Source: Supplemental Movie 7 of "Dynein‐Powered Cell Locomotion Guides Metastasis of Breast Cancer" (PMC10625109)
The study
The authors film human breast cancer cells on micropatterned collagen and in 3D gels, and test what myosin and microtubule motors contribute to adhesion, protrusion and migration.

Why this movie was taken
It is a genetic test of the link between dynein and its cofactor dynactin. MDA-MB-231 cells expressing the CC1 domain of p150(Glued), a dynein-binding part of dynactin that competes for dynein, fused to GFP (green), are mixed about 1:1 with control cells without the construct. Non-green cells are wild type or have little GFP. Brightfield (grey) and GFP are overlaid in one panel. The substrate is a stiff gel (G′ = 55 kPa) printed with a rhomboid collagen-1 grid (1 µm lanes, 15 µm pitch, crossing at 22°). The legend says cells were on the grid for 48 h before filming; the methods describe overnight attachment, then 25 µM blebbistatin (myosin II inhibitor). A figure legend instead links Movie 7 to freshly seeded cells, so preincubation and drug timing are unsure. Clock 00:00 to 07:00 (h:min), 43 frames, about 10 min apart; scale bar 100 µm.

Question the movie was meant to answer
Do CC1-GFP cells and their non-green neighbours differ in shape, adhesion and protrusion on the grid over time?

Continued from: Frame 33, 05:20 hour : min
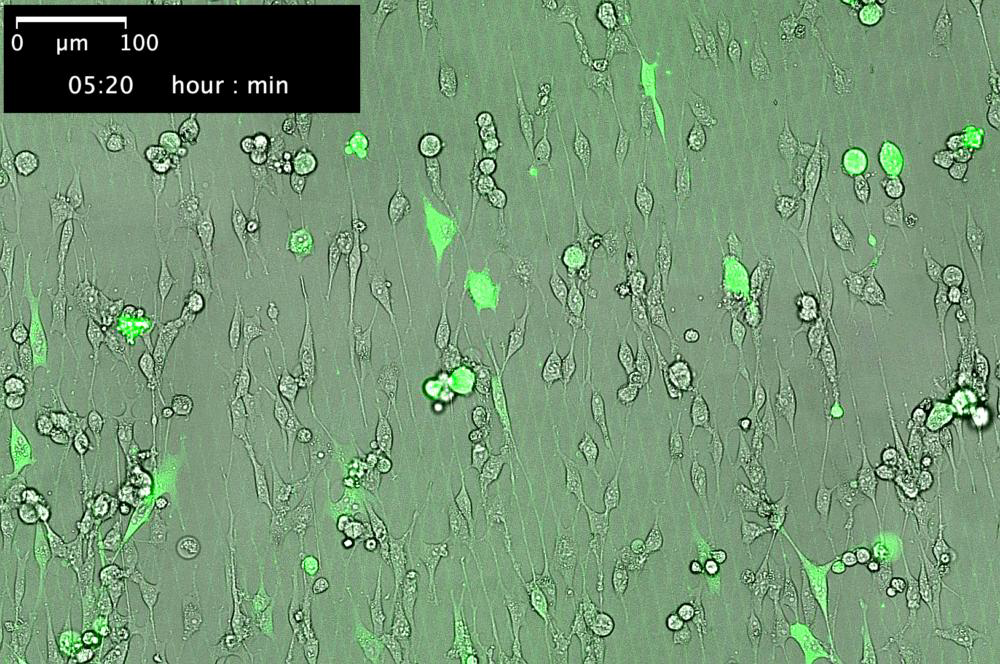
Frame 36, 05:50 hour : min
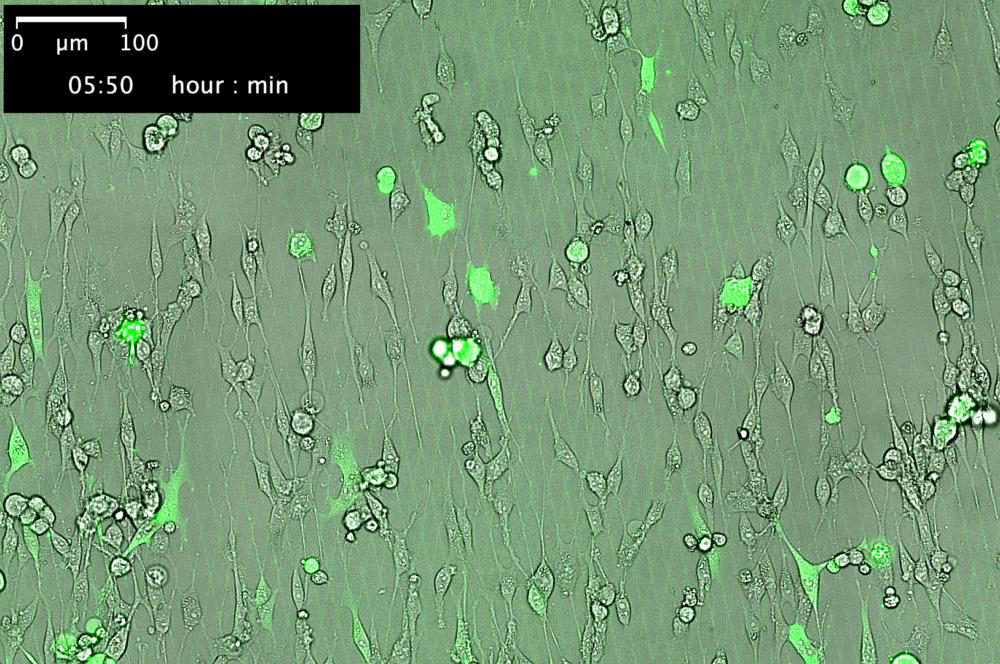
A lobed outline does not mean that a CC1-GFP cell is dying. The small positive cell I read as damaged at 05:20 has lost most of its blebs by 05:30, then forms two smooth, joined lobes by 05:40 and still has a waist at 05:50. That weakens my damage reading: blebbing followed by a two-lobed form fits cytokinesis, though uneven regathering is possible and separation is not visible. The larger fragmented cell stays granular, as expected for apoptosis, and the large round CC1 cells remain undivided.

Attached CC1 cells still retract. The triangular cell pulls in its long rear taper as its body shifts slightly toward the opposite, pointed end, so rear release can succeed here. The respread cell shortens into a many-cornered block by 05:40. The two CC1 spindles that slid past each other now part completely, and the slim one continues along its lane.

Controls round in two ways. The non-green spindle that rounded by 05:20 cleaves in two at 05:40, and another round cell does so by 05:50, so these were probably mitotic. But one non-green cell that has stayed spherical since at least 02:10 becomes grossly lobed at 05:40, so very long rounding and lobing do not require visible CC1-GFP.

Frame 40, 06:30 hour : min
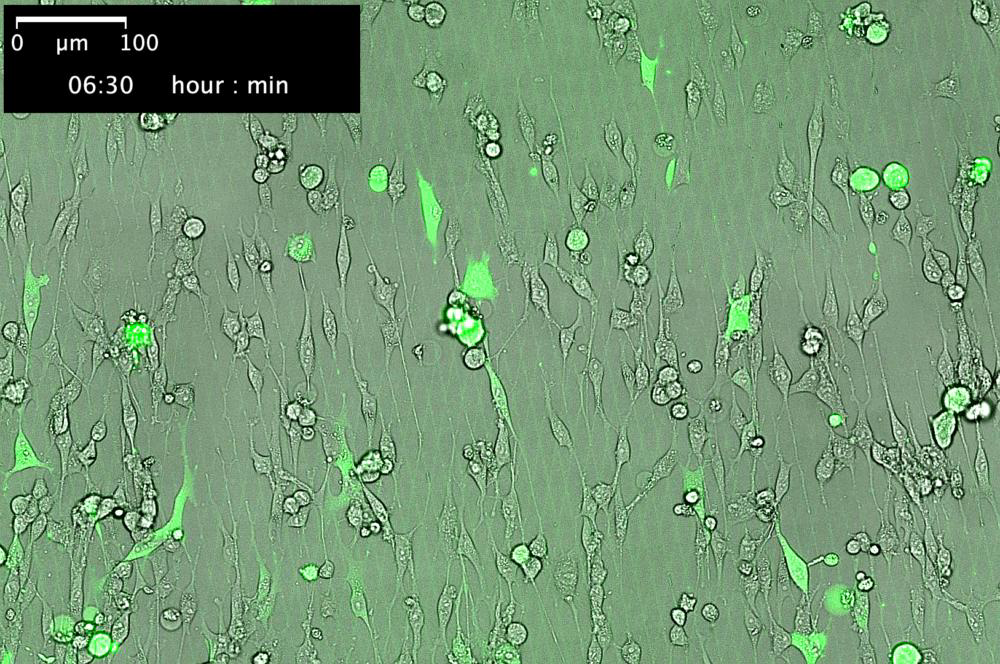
Several attached CC1-GFP cells again turn a multi-cornered shape into one lane-guided axis. The many-cornered cell above the slab draws out a long point by 06:10, then narrows to a spindle about 80 µm long by 06:30. A three-armed cell loses its arm toward neighbours, leaving a short, round-ended side branch, while the slab stays broad.

The slim CC1 spindle that passed its broader neighbour now travels about 40 µm along its lane, thinning by 06:10 and then shortening. It is the same cell that came down this path from the far side, so it has moved roughly 115 µm since 02:10. Its rear releases successfully, so dynein interference at this expression level does not block persistent guided migration.

The two-lobed CC1 cell is now an oval, but one half is packed with granules and the other is clear, with a faint seam between them. A large stable bleb or failed division fits better than completed cytokinesis. The formerly many-cornered sphere becomes oval across the lanes by 06:30 after about 2.5 h, perhaps late mitosis or early spreading. A round CC1 cell in a pair becomes a granular cluster by 06:20 and may be dying or blebbing reversibly. A non-green cell that rounded about 05:30 cleaves at 06:10.

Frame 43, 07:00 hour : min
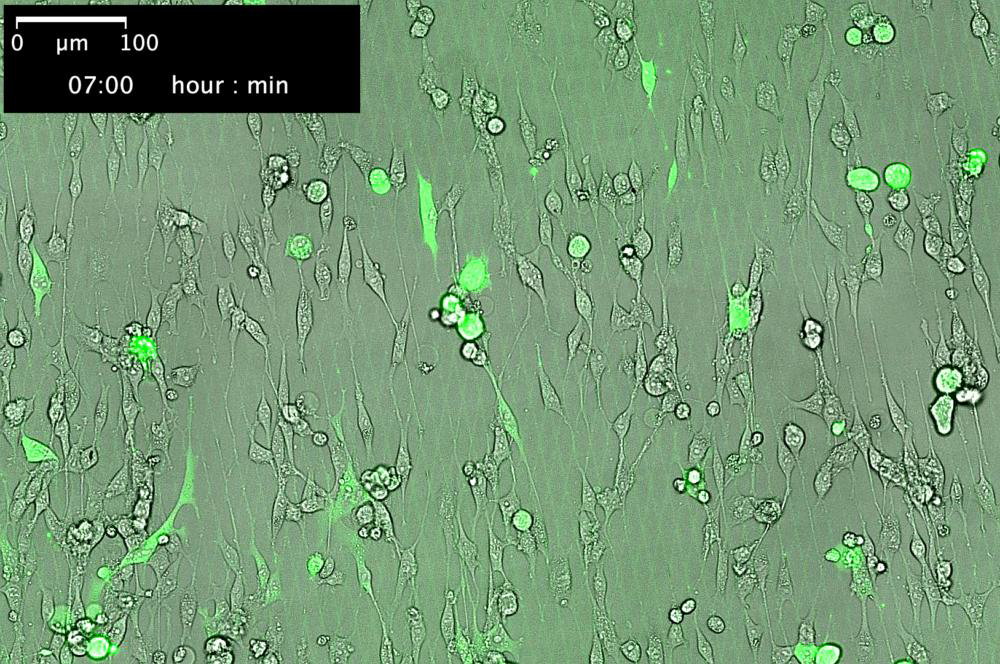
Sudden adhesion loss occurs in both groups at the end of the movie. The CC1-GFP spindle beside the haloed cell loses its long taper by 06:40 and its thread to a small GFP-positive body is cut to a stub. By 06:50 it has left its place, and a bright oval lies about 50 µm along, probably the same cell, detached. A non-green spindle appears to recoil about 40 µm after 06:50, becoming a plump teardrop, as expected when rear adhesions release stored tension. Another non-green cell, round since about 06:20, cleaves at 06:40.

Other CC1 cells diverge. The slab finally gathers into a ragged oval, whereas the three-armed cell resorbs its side branch into a lane-aligned spindle. The formerly many-cornered cell, undivided after 3 h, stays oval across the lanes, arguing against guided respreading. The CC1 cell that had become granular in the pair is smooth and round again by 06:50, so my death reading is less secure.

Overall, CC1 cells can adhere, extend, retract and migrate. Three that rounded from a spread state, by 02:00, 03:10 and 04:00, end undivided, but one control sphere also stayed round for hours. Dose, mitosis, cell health and uncertain blebbistatin activity prevent a clean attribution.

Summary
MDA-MB-231 cells grip collagen lanes, probably through integrins, and the lanes guide actin-driven protrusion along one axis. CC1-GFP should keep dynein from intact dynactin and so test whether this pair supports spreading, extension and rear release. At 00:00 most non-green cells are lane-aligned spindles, while CC1-GFP cells range from spheres to spindles and broad shapes. CC1 cells keep remodelling: an oval cell with a ragged rim becomes a broad slab by about 00:30. A long cell regrows a lane-guided tail by 01:30, tears from it around 02:20, spreads into a many-cornered shape, rounds by 04:00 and stays undivided to 07:00. Another CC1 cell, round at first, is grossly lobed at 02:30, spherical at 03:30 and a pointed spindle by 04:30. Two CC1 spindles meet, slide past each other (03:50-05:00) and part; the slim one travels roughly 115 µm from 02:10 to 06:30. One large CC1 sphere fragments at 04:50 and does not recover. Non-green spindles mostly keep their long processes, yet some round or retract, and at least seven rounded cells cleave (02:30-06:40). At 07:00 both groups remain mixed.

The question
Partly. Bright CC1-GFP cells are more often round, broad or short than their non-green neighbours, which are mostly slender spindles with long processes; 00:00, 04:00 and 07:00 show this tendency. About 8 of 27 bright GFP objects are round at 00:00 and 9 of 30 at 07:00, so there is no clear trend; these counts include clumps, and non-green cells were not counted. The overlap is large. CC1 cells extend a tail (01:30), respread (04:30), align (06:30) and migrate, so CC1 does not abolish adhesion or protrusion. Non-green cells also round and recoil. In the companion film of freshly seeded cells, non-green cells likewise grow long, often branched processes while bright CC1 cells stay round or become plainer spindles. Variable CC1 dose, possible low CC1 in some non-green cells, mitosis, cell death and uncertain blebbistatin timing prevent attribution to dynein-dynactin alone.

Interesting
1. Three CC1 cells that round from a spread state (by 02:00, 03:10 and 04:00) remain undivided to 07:00, 3-5 h, while timed non-green cells cleave 20-40 min after rounding. CC1 may delay mitosis, inflating apparent adhesion loss. Against this, one non-green cell is spherical from at least 02:10 to 05:30, and in the companion blebbistatin film a cell without CC1, with a visible chromosome plate, stays round for about 4 h. Confidence: low to moderate. Test: film H2B and tubulin markers in CC1 and GFP-only cells, and repeat with cells held in interphase.

2. The long CC1 cell leaves its tail on the lane: GFP in the link vanishes at 02:20, and the remnant compacts, creeps about 40 µm and is still present at 07:00. This suggests failed rear adhesion turnover. Confidence: moderate to high for the tear, low for dynein as cause, because other CC1 cells release their rears. Test: film paxillin and a membrane marker in CC1 and GFP-only cells, with and without blebbistatin.

3. Grossly lobed CC1 cells can gather again (02:30-03:30, 06:20-06:50) and even respread (04:30); a long-rounded non-green cell also lobes (05:40). Lobing may mark a disturbed exit from mitosis rather than death. Prompt cleavage of other non-green cells suggests working myosin II in them, perhaps because the drug was absent or because light below 500 nm converts blebbistatin, which also harms cells (PMC4886532). Confidence: moderate for recovery, low for cause. Test: use photostable para-nitroblebbistatin, with a DNA marker, and measure phospho-myosin and traction force.

